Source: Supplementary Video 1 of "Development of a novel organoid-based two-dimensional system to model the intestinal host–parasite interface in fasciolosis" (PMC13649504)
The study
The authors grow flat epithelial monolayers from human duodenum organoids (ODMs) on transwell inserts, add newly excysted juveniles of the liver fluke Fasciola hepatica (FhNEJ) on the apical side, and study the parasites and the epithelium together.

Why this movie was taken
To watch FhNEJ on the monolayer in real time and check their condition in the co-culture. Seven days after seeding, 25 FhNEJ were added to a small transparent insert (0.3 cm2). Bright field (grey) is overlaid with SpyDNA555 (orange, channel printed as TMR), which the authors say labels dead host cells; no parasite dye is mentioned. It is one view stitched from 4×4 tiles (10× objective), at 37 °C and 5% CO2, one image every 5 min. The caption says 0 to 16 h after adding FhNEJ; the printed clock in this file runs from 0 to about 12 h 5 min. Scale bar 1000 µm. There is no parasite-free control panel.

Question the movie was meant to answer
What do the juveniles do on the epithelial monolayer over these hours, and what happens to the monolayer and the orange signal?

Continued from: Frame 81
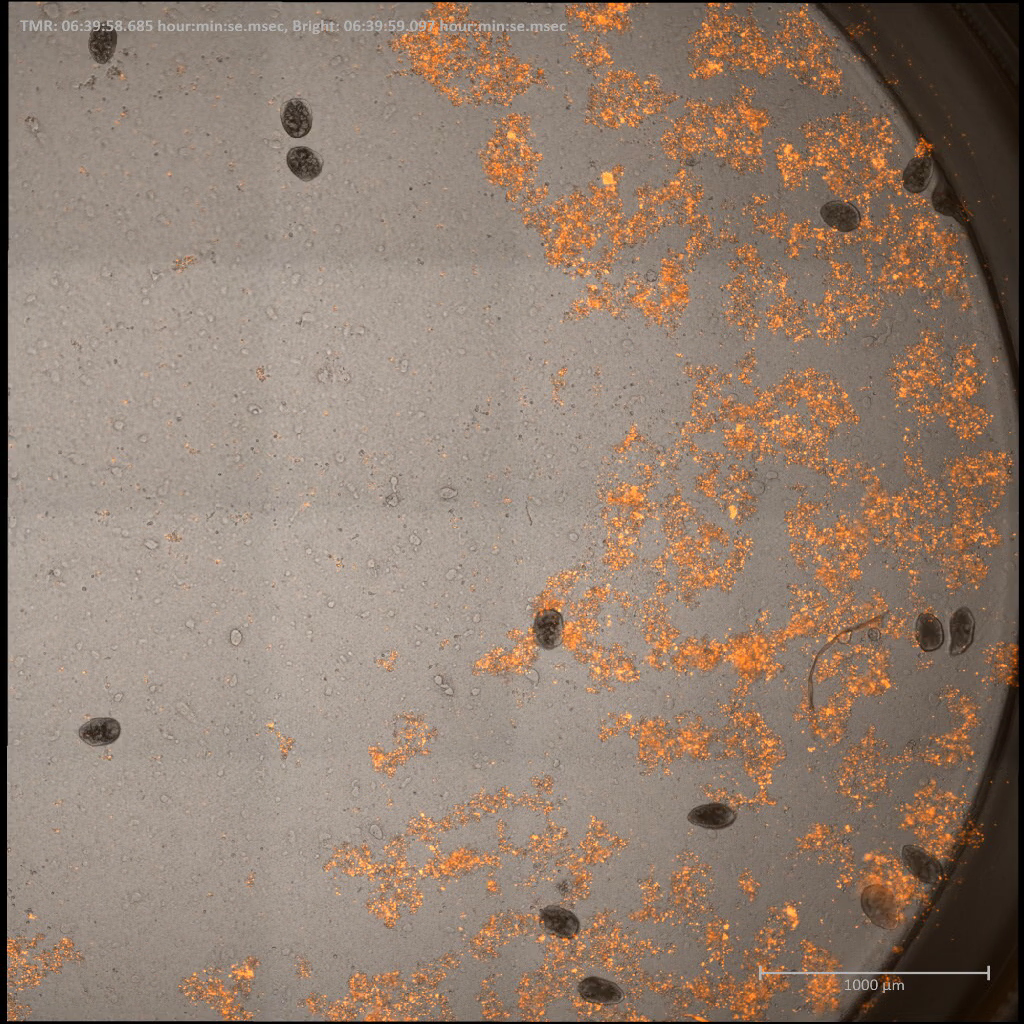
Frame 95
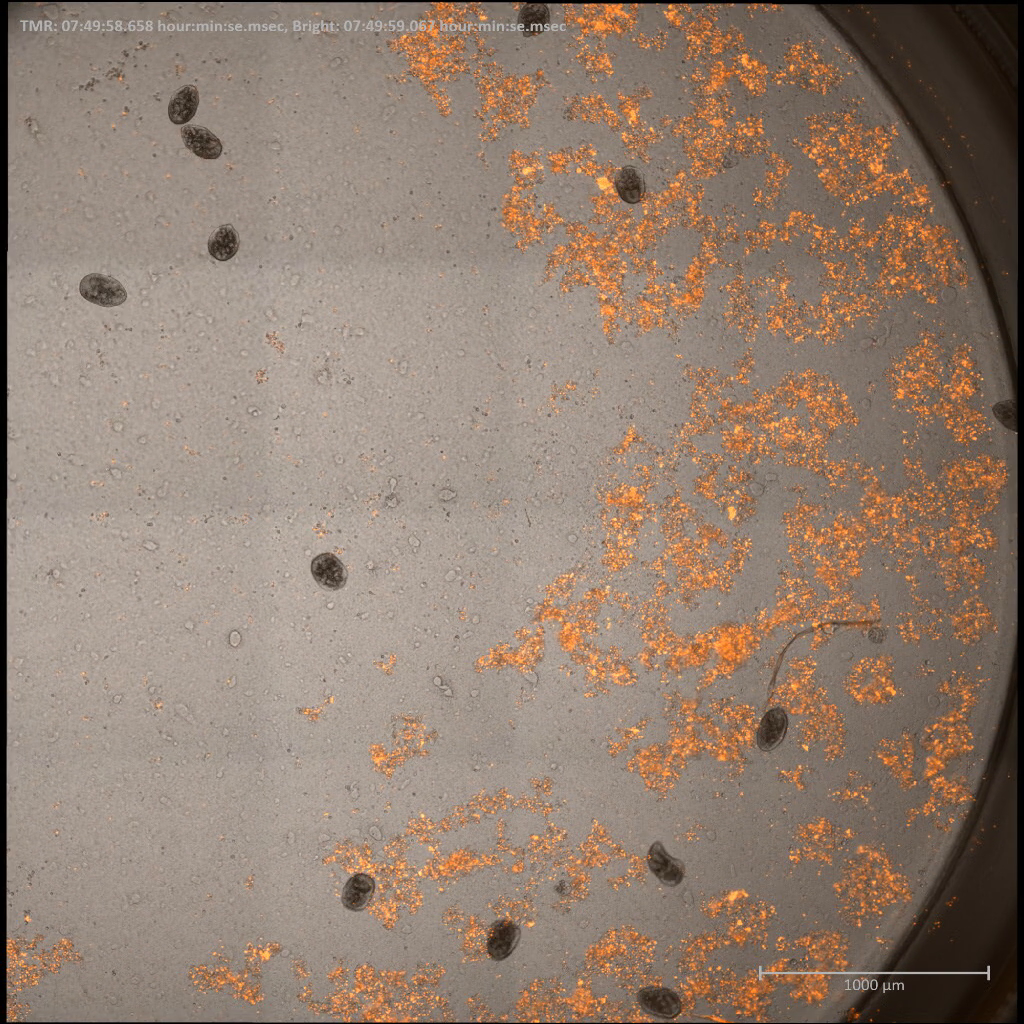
The juveniles still travel vigorously nearly eight hours in, and they now spread away from the wall. About six lay against or close to it at 6 h 40 min and only one does now, while five occupy the open monolayer. This favours chance redistribution over wall-seeking. At about 7 h 25 min two worms drew one end into a thin extension, and at 7 h 40 min another stretched to roughly 300 µm, so their muscle still works well. Close pairs recur, so earlier contacts may not all be chance, although identities and attraction remain untested.

The worms also move stiffer objects: the free end of a curved fibre shifted about 200 µm between 6 h 55 min and 7 h 05 min, with a worm beside it at 7 h and two against it by the end. At 7 h a worm also lies in the brightest inner patch, whose signal blurs around it; five minutes later the worm has gone and the patch is sharp again. This fits a worm lifting loose material out of focus. The signal overlapping a worm near the wall likewise remains as a patch without any worm, supporting debris over parasite death. Many central epithelial outlines stay in place, with no visible hole or clear rise in labelling.

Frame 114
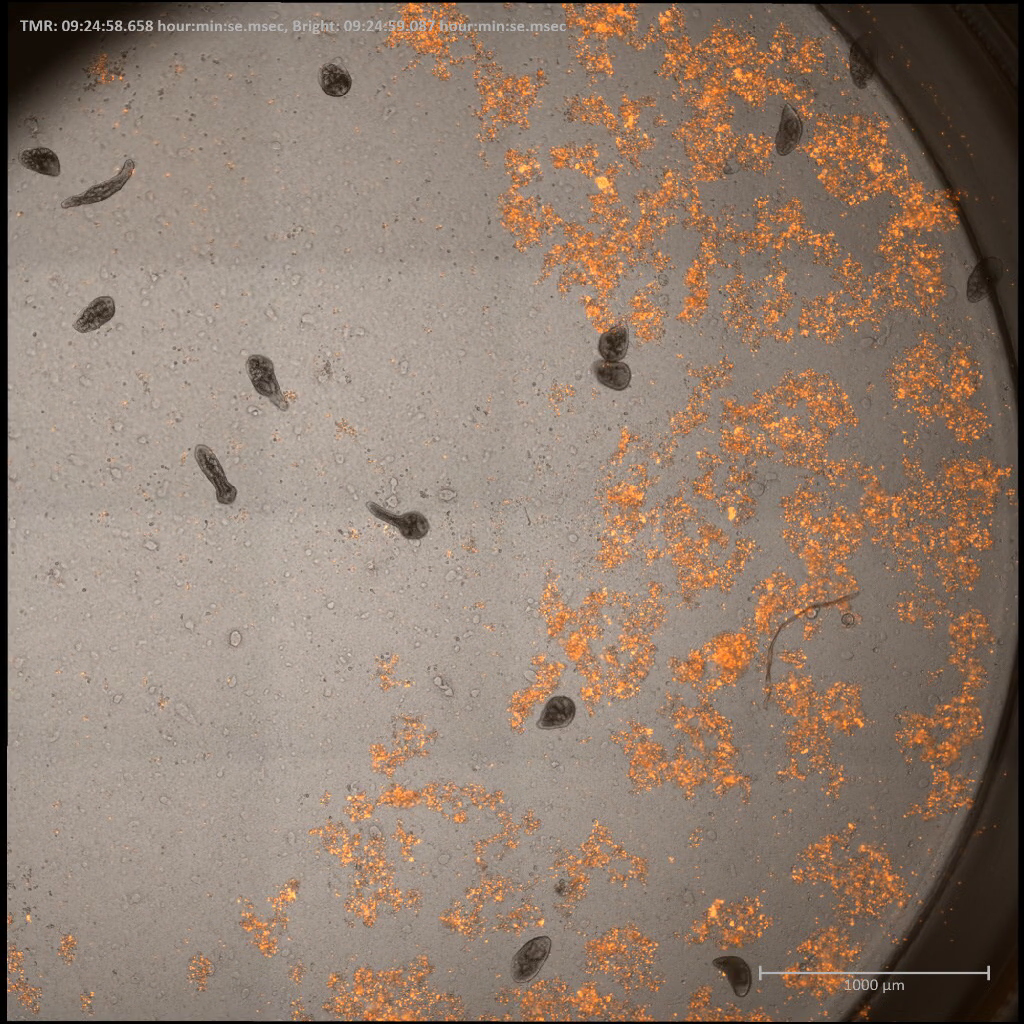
The juveniles keep full muscular mobility past nine hours, and several are caught mid-stride on the open epithelium. About seven lie there, four of them drawn out, the longest to 300–350 µm; others have one thin end and one rounded end. Circular muscle probably narrows part of the body while the wide end is held or pulled along, though suckers are not resolved. A pair touching at about 8 h 05 min had parted by 8 h 20 min, and another pair now touches, so contacts still look brief.

Two small SpyDNA-positive clusters on the central epithelium separate worm pushing from drift. One is carried nearly 500 µm in steps; its neighbour stays put until a worm passes close by at about 9 h 05 min, then shifts about 100 µm before another worm's narrow end reaches it now. An arm of the inner patches, where a worm lay from 8 h 20 to 8 h 35 min, swings over 200 µm by 8 h 55 min.

Many rounded epithelial outlines keep their places and no hole is visible. However, fine dark granules are now more than twice as many as at the start, some gathered around a pair of these outlines. Most carry no SpyDNA signal, so they may be fragments or shed cells the dye does not report.

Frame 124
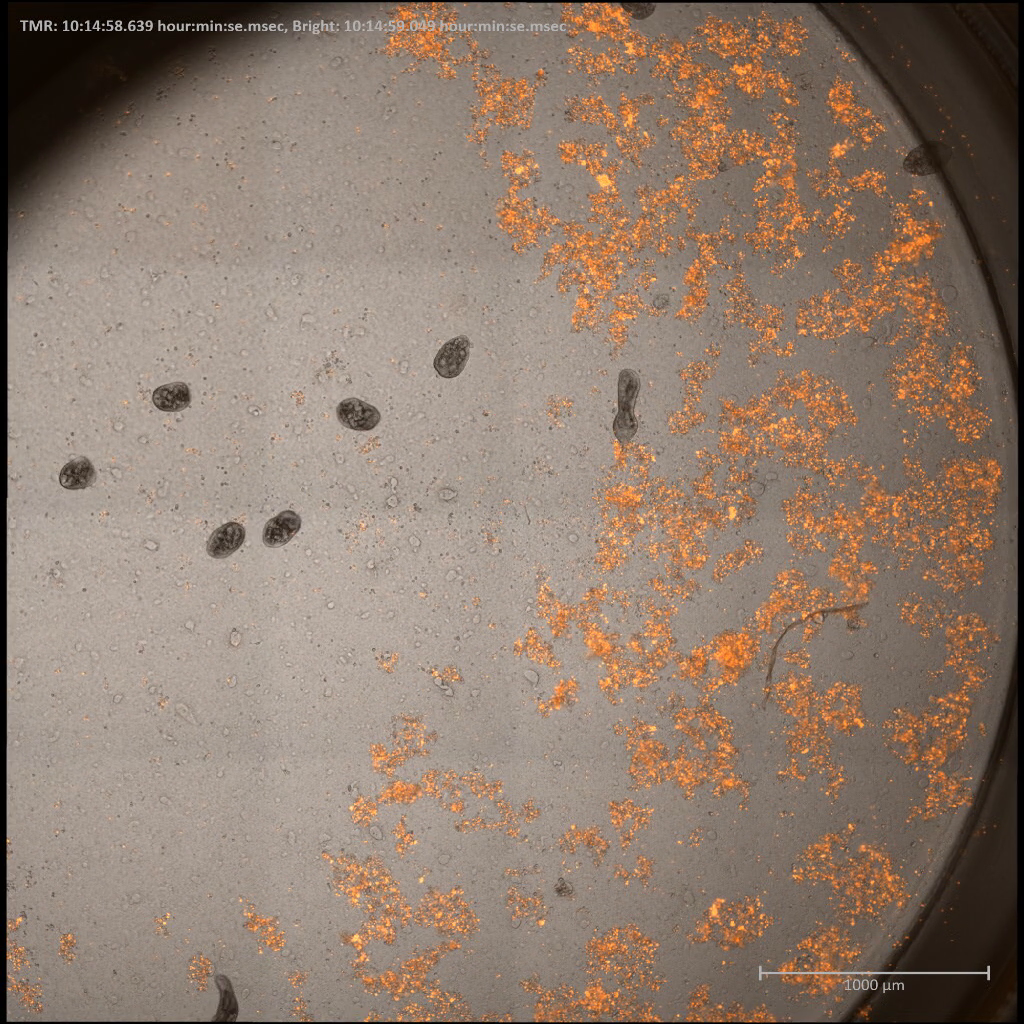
The juveniles gather on the open epithelium and then disperse, with no visible sign of exhaustion. About ten lie there at 9 h 35–40 min, when roughly 16 are in view. Only eight remain in view by 10 h 05 min, then ten now. Most probably crawled out of view, since the field covers only part of the insert and the spreading corner shadow may hide some; crossing cannot be excluded, but no hole marks an exit. Six rest as ovals on the epithelium, while another at the inner debris edge is drawn out to about 300 µm with a waist. A pair touching at 9 h 50 min had separated by 9 h 55 min.

A worm lay beside an inner SpyDNA-positive patch as a piece broke off at about 9 h 35 min. Nearer the wall, patches opened and regrouped along worm routes. On the central epithelium, one small cluster shifted just over 100 µm, while the one a worm had touched barely moved. Many rounded outlines stay fixed, and total labelling is steady, so dark granules still accumulating between the outlines are not matched by more dye-positive material. Shadow now covers the corner group, leaving its apparent increase unresolved.

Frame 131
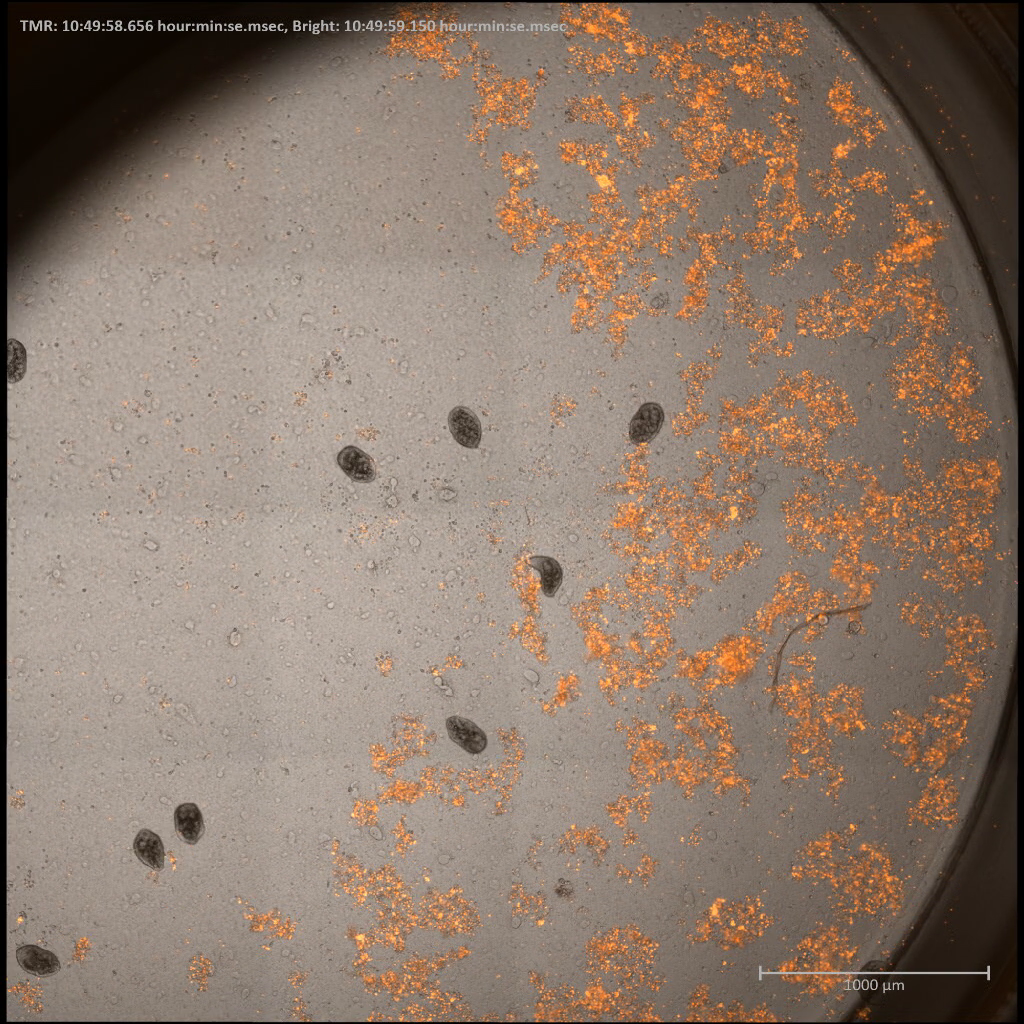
The juveniles remain active, and one now appears to use the wall as a guide. A worm shape occupies successive positions along the rim from about 10 h 20 min, ending as a dim outline at the far end of the visible arc. If it is one animal, it covered some 3.5 mm in 30 min, close to a body length per minute. Wall contact may thus steer a worm once met, even though the population showed no wall-seeking. A pair lay close at 10 h 40–45 min and a close pair now lies about 500 µm away; if the same animals, some associations outlast the brief contacts seen before.

A SpyDNA-positive strip had separated from the inner patches by about 10 h 30 min, so the bent worm now beside it probably arrived afterwards. Another strand's end swung roughly 300 µm, where a worm lay at 10 h 45 min. Many epithelial outlines stay fixed, with no visible hole or clear rise in labelling.

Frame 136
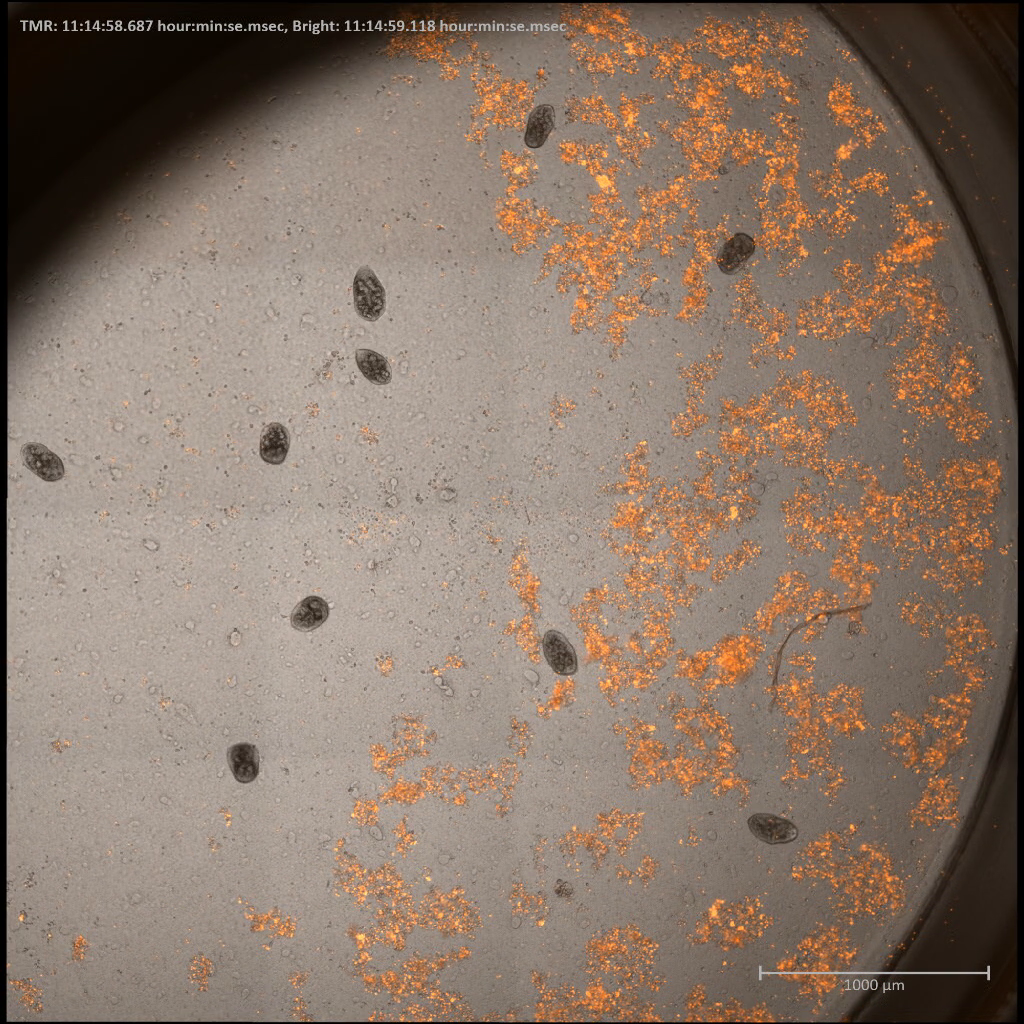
The juveniles still alternate parking and travel past eleven hours, and a long rest again leaves no visible mark on the epithelium. One worm on the central monolayer holds its spot from 10 h 45 min to at least 11 h 05 min, then goes. The surface it vacates shows no hole or new SpyDNA-positive patch, and the small labelled cluster beside it stays put, although subtler junction damage would not show. At about 11 h and 11 h 10 min, worms reach out with a thin end, so muscle still works well.

The lower pair stays close until about 11 h, with a third worm joining only briefly, modestly supporting longer associations. No pair remains there by 11 h 05 min.

Debris changes stay local to traffic. A patch among the outer debris was displaced and spread toward its neighbour after a stretched worm lay there at 11 h 05 min, and the inner strip loosened near a passing worm. Ten juveniles remain in view, six on open epithelium, with no clear rise in total labelling. The dark granules on the central epithelium now number at least two and a half times the starting count, widely scattered rather than confined to this worm's resting place.

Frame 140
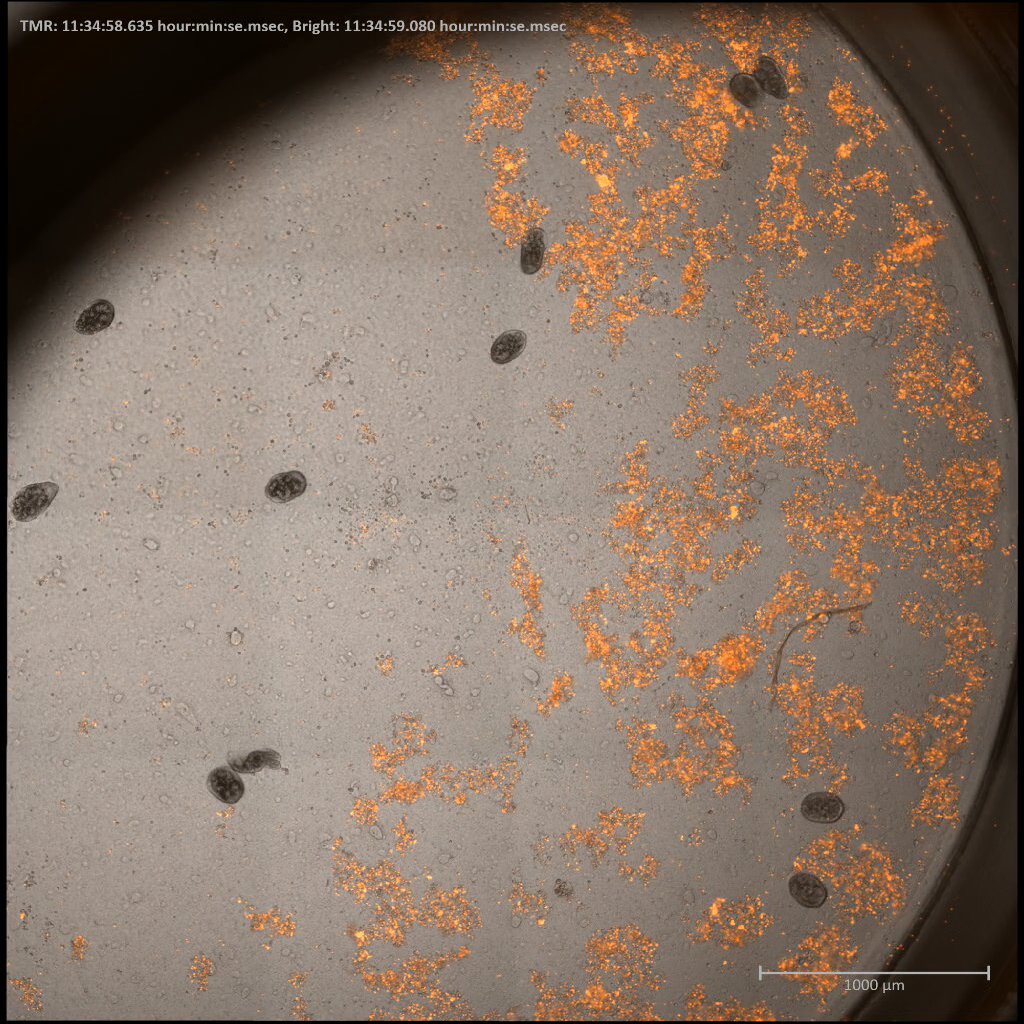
The juveniles are still alternating rest and crawling at 11 h 35 min, and close encounters recur even though few animals are in view. On the lower central epithelium, one worm parked for ten minutes while another approached stepwise, and an oval now touches an irregularly bent neighbour, probably these two. Bending is consistent with active muscle, but a tile join near this worm may distort its outline. A second pair has formed among the outer debris within five minutes. Attraction remains unproven.

Debris movement still follows contact. By 11 h 20 min a worm's narrow end lay beside a small SpyDNA-positive cluster, which had shifted about 60 µm, while its neighbour stayed put. A gap now separates outer patches between a vacated resting place and the new pair, probably opened by a passing worm. The worm resting by the inner strip also left by 11 h 30 min, exposing no visible hole. Many epithelial outlines stay fixed, without a clear overall rise in labelling.

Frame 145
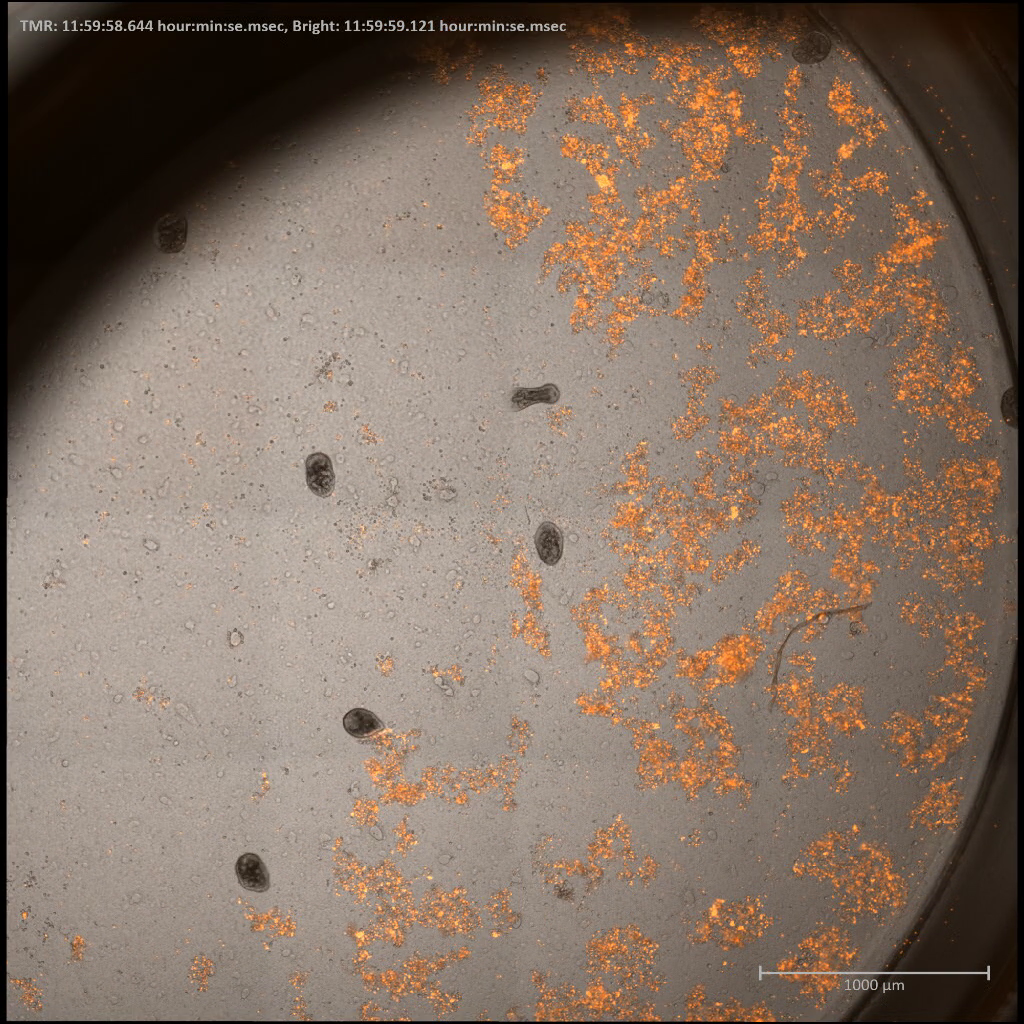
The juveniles remain mobile at 12 h, and both pairs present at 11 h 35 min have come apart, the outer one by 11 h 40 min and the lower one by 11 h 45 min. Another worm came close to a parked juvenile only briefly, which weakens the case for lasting association. That parked worm stayed for at least 20 min, then apparently turned and shifted about 150 µm, leaving no visible hole or new labelling.

Worm shapes advance about 1.6 mm along the wall between 11 h 50 min and 12 h. If this is one animal, its pace matches the earlier rim run and supports wall-following. Another juvenile is now waisted with two wide ends, probably from local circular-muscle contraction.

A SpyDNA-positive cluster joined an inner patch about 175 µm away after a worm lay beside it at 11 h 50 min. Many epithelial outlines stay fixed, with no clear overall rise in labelling. Eight juveniles are visible, though departures and shadow make this no evidence of crossing.

